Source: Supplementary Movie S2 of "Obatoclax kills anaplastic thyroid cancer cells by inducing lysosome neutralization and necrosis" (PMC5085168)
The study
The authors treat mouse and human thyroid cancer cells with Obatoclax, a small molecule designed to inhibit the BCL2 family of anti-apoptotic proteins, and examine where the drug goes in the cell and how it acts.

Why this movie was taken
It belongs to a time-lapse set of live D445 cells (mouse poorly differentiated thyroid carcinoma line, Kras G12D, Trp53 null) with Lysotracker alone, Obatoclax alone, or both. Here cells are treated with Obatoclax (500 nM in the methods). Green is the drug's own fluorescence; no protein is tagged. Single panel, inverted Olympus IX71 microscope, cells in a glass chamber slide. Imaging began after the drug was added; one image per minute, printed clock 1 to 41 min. No scale bar.

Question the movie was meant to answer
How is the green Obatoclax signal distributed in the cells, and does its pattern or brightness change over about 40 min?

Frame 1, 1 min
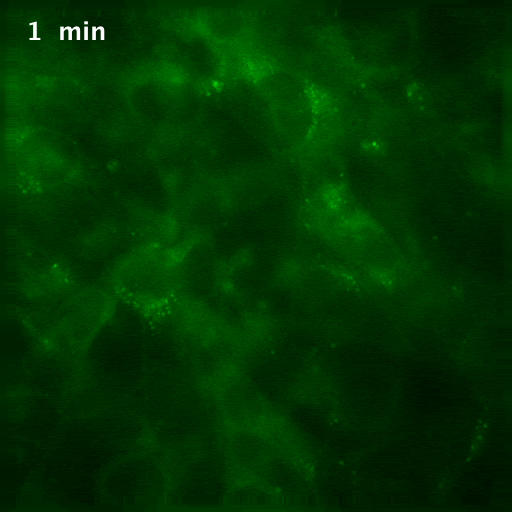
These mouse thyroid carcinoma cells carry oncogenic Kras and lack p53, and they are taking up Obatoclax, which reports its own position because the molecule itself fluoresces. The drug was designed to block BCL2-family proteins, which guard the outer mitochondrial membrane and also sit on the ER, so binding to those targets alone would predict a reticular or mitochondrial pattern. Obatoclax is also lipophilic and weakly basic. Molecules of this kind generally cross membranes uncharged, become protonated inside acidic lysosomes and are trapped there, for as long as the proton pump keeps the lumen acidic. The movie asks which compartments hold the drug and whether that changes over 40 minutes.

By clock 1 min the drug has already entered the cells: a diffuse haze fills the cytoplasm, probably drug in internal membranes plus out-of-focus light, and leaves rounded, dimmer areas that are likely nuclei. Several cells also concentrate signal in small puncta, clustered on one side of the nucleus, in one cell as a crescent along its edge. Late endosomes and lysosomes commonly gather there, so early lysosomal trapping is my favoured reading. Without a lysosomal marker or a pre-drug frame, other vesicles or autofluorescent granules remain possible.

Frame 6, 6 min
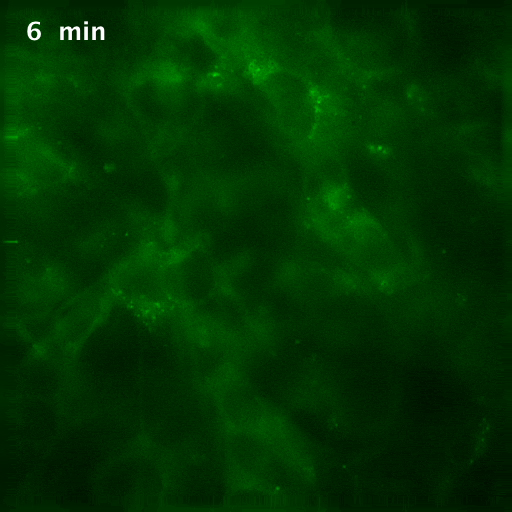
The cells keep holding Obatoclax in the same kind of vesicle-like puncta, and over these five minutes the drug neither floods new compartments nor clearly builds up. The crescent beside one likely nucleus and the large juxtanuclear cluster in another cell both persist, while the puncta within them rearrange from minute to minute. That restlessness fits mobile organelles such as late endosomes and lysosomes, which motors carry along microtubules in other cells. It does not identify them, and one image per minute is too sparse to follow most of them individually.

The cells do not behave alike. Puncta fade into haze in a few cells toward one side of the field, whereas a cluster bordering the crescent cell's nucleus becomes more distinct. Vesicles moving through the focal plane, or slight focus drift, could do this. Bleaching or loss of trapped drug could contribute to the fading, but the diffuse cytoplasmic signal shows no matching rise that would point to release.

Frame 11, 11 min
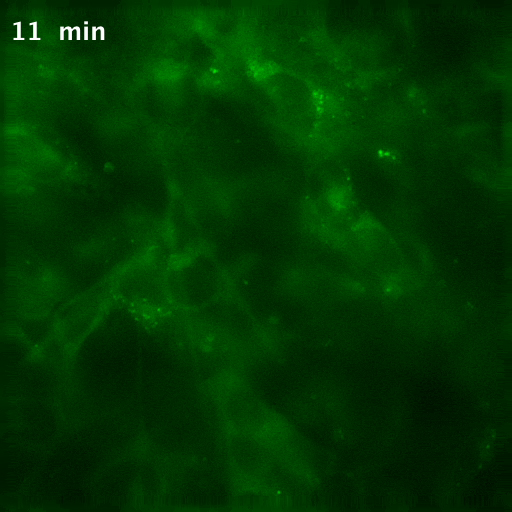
The cells keep Obatoclax in the same juxtanuclear vesicle clusters, with no sustained brightening and no spread of drug into the dim likely nuclei, so distribution looks close to steady over these minutes. What changes is vesicle arrangement. The crescent's tail thins only at the end, while its thicker part resolves into separate round puncta. That favours a string of vesicles over one continuous structure, though a single frame cannot show that the tail is dispersing. In the cell below, a punctum creeps along the edge, away from the bright juxtanuclear mass, by about a third of a nuclear width in four minutes. The mass itself hardly moves, so the cell is not simply carrying it; the pace is far slower than typical motor-driven runs, so it may pause often.

A neighbouring cell now shows a clearer rim around its dim, rounded centre, which strengthens the reading of these areas as nuclei. Drug in perinuclear ER or the nuclear envelope could outline it, but a small focus change would do the same. The isolated cluster brightens and dims repeatedly, so its final brightness is not evidence of uptake.

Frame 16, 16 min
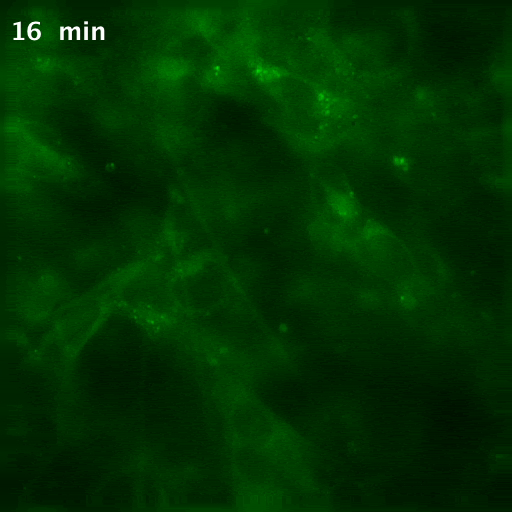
The cells begin to pull apart while still holding Obatoclax in discrete vesicles near the dim likely nuclei. Cells on the crescent cell's side shift outward by up to about a fifth of a nuclear width while those opposite barely move; the gap beside the crescent cell darkens, and its bridge to the cell below thins toward strands. Retraction under tension fits, although an out-of-focus cell leaving the gap could add to the darkening.

Within the crescent cell the puncta rearrange but the tail still contains separate vesicles, so its thinning at 11 min was not lasting dispersal. In the isolated cluster, a short row of puncta becomes a compact group, by the vesicles gathering or the row tilting in depth. In the cell below the crescent, the edge punctum reverses and comes back to the bright juxtanuclear mass, moving further than the mass itself. Travel both ways along one edge suits a vesicle on a microtubule track, with dynein a plausible inward motor as in other cells.

A long thin cell edge or process sharpens as the lower puncta soften, so a focal shift probably explains that fading better than drug loss.

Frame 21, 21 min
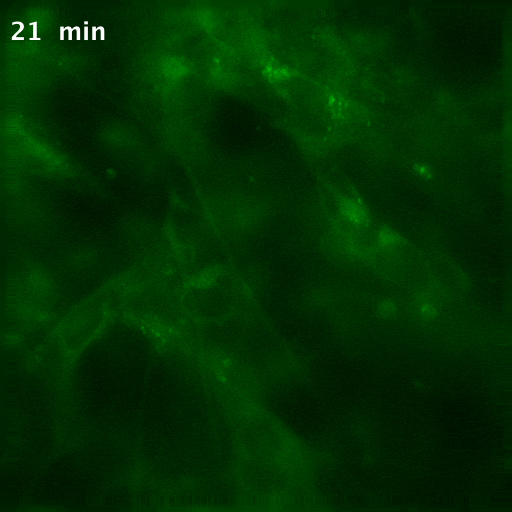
The cells keep separating while retaining Obatoclax in juxtanuclear puncta, with no sustained build-up and no filling of the dim likely nuclei. Cells on the crescent cell's side move outward by up to a third of a nuclear width, those below move down, and those at the opposite upper corner move slightly the other way. Such spreading motion cannot be one common drift; it suggests a connected layer being pulled open, and the gap beside the crescent cell darkens further. The crescent cell and the cell below stay joined by narrow strands.

In the crescent cell, the bright puncta gather into a tight column while a few separate ones persist in the tail, so the vesicles rearrange without losing their drug. In the cell below, the edge punctum hardly gains on the bright mass after the first minute or two, which gives no further support for inward transport. A solitary punctum crosses the gap against the neighbouring cells' motion, covering roughly a nuclear width; it is probably loose in the medium, or in a thin cell extension.

Some puncta near the upper cells fade while the lower nuclear rim sharpens again, which favours focus change over drug release.

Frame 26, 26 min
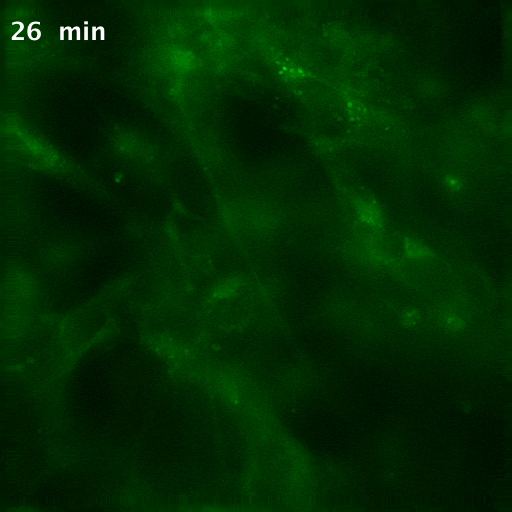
The cells are losing contact with one another: the arm-like cell beside the lower cluster parts from it at about 24 to 26 min, leaving thin strands across a new dark gap, while the crescent cell's side moves outward by nearly half a nuclear width. The remaining strands look like retraction fibres or stretched bridges, as when tension exceeds adhesion.

The cells still hold Obatoclax in separate juxtanuclear vesicles. In the crescent cell, the tight column seen at 21 min loosens into an arc of individually visible round puncta, and its upper neighbour's clump also resolves into discrete puncta. The vesicles probably sat close together without fusing, although sharper focus alone could separate them. The upper neighbour's puncta stay as bright as before while its haze dims, so there is no sign there that retention is failing; this does not measure lumen acidity.

The lower cell's juxtanuclear cluster blurs over the last two minutes. Drug escaping into the cytoplasm should brighten the haze around it, but that haze dims too, so uneven focus is likelier. Two rounded bodies beside the opposite cells show internal puncta, suggesting clustered vesicles or small rounded cell pieces.

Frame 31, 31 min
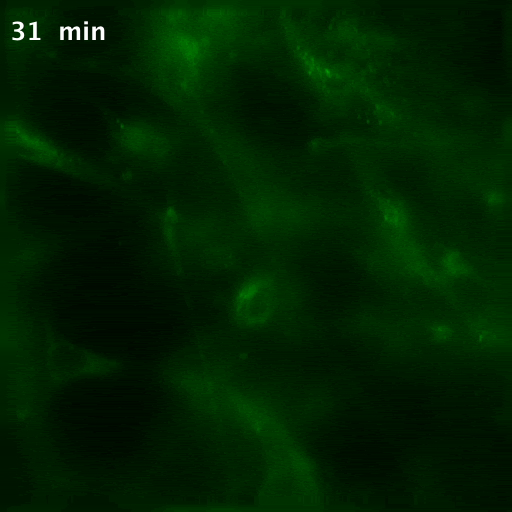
The cells are pulling in their edges and long processes while still holding Obatoclax in vesicles. The branched process near the field's centre loses its fork and becomes a club-like tip on a thin tail, the sparse lower cell gives up its upward-reaching arm, and the dark gaps widen. Cells on the crescent cell's side and those below move away in different directions by more than half a nuclear width, while the upper left hardly moves. A rising focal plane would hide thin edges but would not carry cells apart, so weakened adhesion or actomyosin contraction is more plausible, from drug or illumination stress.

The nuclear rim beside the lower cluster becomes a sharp, closed ring, roughly a quarter narrower than at 21 min, with drug signal capping one side. The ring brightens while the field dims by about a fifth, so rounding of this cell, which stacks its membranes in depth, fits better than uptake. The cluster itself does not recover: its puncta sink into haze that also dims, giving no sign of release. The crescent cell shows fewer, dimmer puncta, while its upper neighbour's stay distinct and line up along the cell edge; uneven focus or partial drug loss could explain this difference.

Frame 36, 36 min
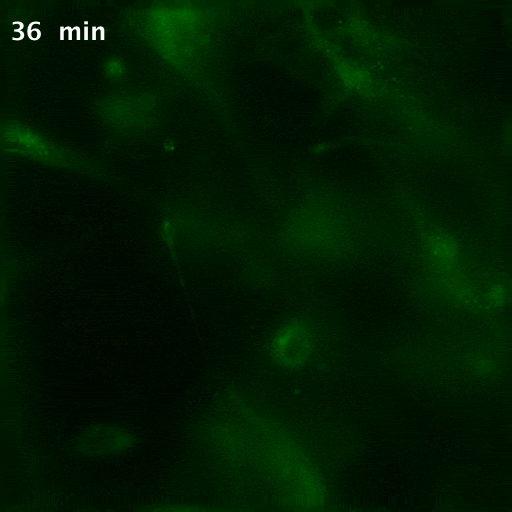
The cells keep moving apart, and Obatoclax stays outside the dim likely nuclei, but fewer vesicles stand out. Cells opposite and below retreat outward by up to a nuclear width, faster after 34 min, those at the top shift upward, and the elongated cell at the far edge stays put: a layer opening around a growing gap rather than one shared shift. The sparse lower cell changes from a triangular outline to a compact spindle around a dim, likely nuclear centre. The club-tipped process keeps its tip almost in place while the lower cell backs away, so the fine thread between them stretches. That is how a retraction fibre held by a remaining adhesion would look.

The crescent cell's upper neighbour loses its distinct row into haze, the crescent cell keeps only faint puncta, and the cell with the nuclear rim still holds its bright cap. Release into the cytoplasm should brighten the surrounding haze, yet most cells dim overall, so cells leaving the focal plane explain this better, with some drug loss possible. A small ring-like body appears abruptly at 33 min and drifts upward, and a small punctate body wanders on its own course; both are probably loose or floating.

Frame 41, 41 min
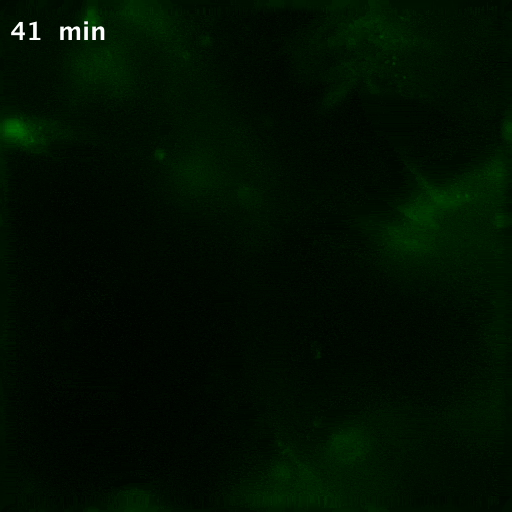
The cells are now pulling in their extensions and moving apart, so failing adhesion under actomyosin tension looks likely. The club-tipped process lets go after 36 min and recoils: its rounded tip travels well over a nuclear width in the first minute, more slowly in the next two, and reaches the lower cell along the connecting thread by 39 min. A fast start that slows is what a stretched elastic process would do on release, and focus alone could not produce it. Next to the upper punctate cell, a neighbouring edge bows and then draws into a straight spike as a dark gap opens; a jagged outline below it resembles a margin pulling off remaining attachments. The elongated cell at the far edge withdraws its long tail and gathers into a compact bright end. Drug, light or handling stress could be responsible.

A few puncta in the upper right cells still hold Obatoclax, while the nuclear ring blurs and most cells dim. The field loses over 40% of its signal in five minutes, the steepest fall so far. Bleaching at one image per minute should not speed up like this, so cells leaving the plane or the field probably dominate. The movie ends without sustained drug build-up or clear release, and the vesicles' identity remains unproven here.

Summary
These Kras-driven, p53-null thyroid carcinoma cells take up Obatoclax before imaging starts. At 1 min the drug forms a cytoplasmic haze, probably in internal membranes, plus puncta beside dim, likely nuclei. My favoured explanation is that this weakly basic, lipophilic drug crosses membranes uncharged and is protonated and trapped in acidic late endosomes or lysosomes. Other cancer cells trap it there (PMC4780728, PMC4924745), but this movie carries no marker for them.

For about 14 min the cells keep the same pattern and brightness while vesicles rearrange within their clusters. From about 11 to 16 min the layer starts to open: cells move outward in different directions, gaps darken and bridges thin. Contact between lower cells breaks at 24 to 26 min, processes withdraw by 31 min, and after 36 min a tethered, club-tipped process recoils to its cell within three minutes. By 41 min most of the central field is nearly empty of signal, although a few puncta persist in the upper right cells.

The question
The movie answers this partly. Obatoclax is cytoplasmic, concentrated in puncta near nuclei in some cells and largely absent from the likely nuclei; 1, 11 and 21 min show this best. Mean signal stays within about 5% of its start to 15 min, then falls by about a fifth at 26 min, over a third at 31 min and nearly three quarters at 41 min. The fall accelerates, which argues against bleaching as the main cause; cells retracting out of the plane or field, and defocus, explain it better. Drug loss remains possible. Vesicles fade together with the haze around them, so no frame shows drug clearly moving from vesicles into cytoplasm, and one cell's puncta stay bright through 26 min while its haze dims. Initial uptake was missed. The puncta cannot be called lysosomes from this movie alone, but in the paper's double-labelled companion movies about 85 to 90% of Obatoclax puncta coincide with Lysotracker signal, against about 35% expected by chance; spectral overlap was not tested.

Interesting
The cell layer opens progressively, beginning by about 16 min and ending in recoil of processes. Cells in the Lysotracker-only companion movie hold their positions for 40 min, while cells in the companion with both dyes also spread apart, more mildly. That points toward the drug, or the light used to excite it, more than toward handling; it is one movie per condition. I am confident of retraction, but not of its cause. Vehicle-treated cells under the same illumination, unilluminated drug-treated cells, and myosin inhibition would test it.

Neighbouring cells differ in puncta: some hold dense juxtanuclear clusters while others show mostly haze. They may differ in acidic vesicle number, pH or uptake. I am moderately sure that the difference is real, since focus varies. Obatoclax raises lysosomal pH within 15 minutes in ovarian cancer cells (PMC4780728), so trapping could limit itself. Confocal stacks with a lysosomal marker and a pH reporter, with and without bafilomycin, would separate these.

Around 26 to 31 min one nuclear rim narrows into a sharp ring with a bright cap, brightening while the field dims. This is probably a rounding cell; drug in the nuclear envelope or ER, a non-lysosomal pool perhaps relevant to BCL2-family targets, could contribute. My confidence is low; ER and nuclear-envelope markers with DNA staining would decide.

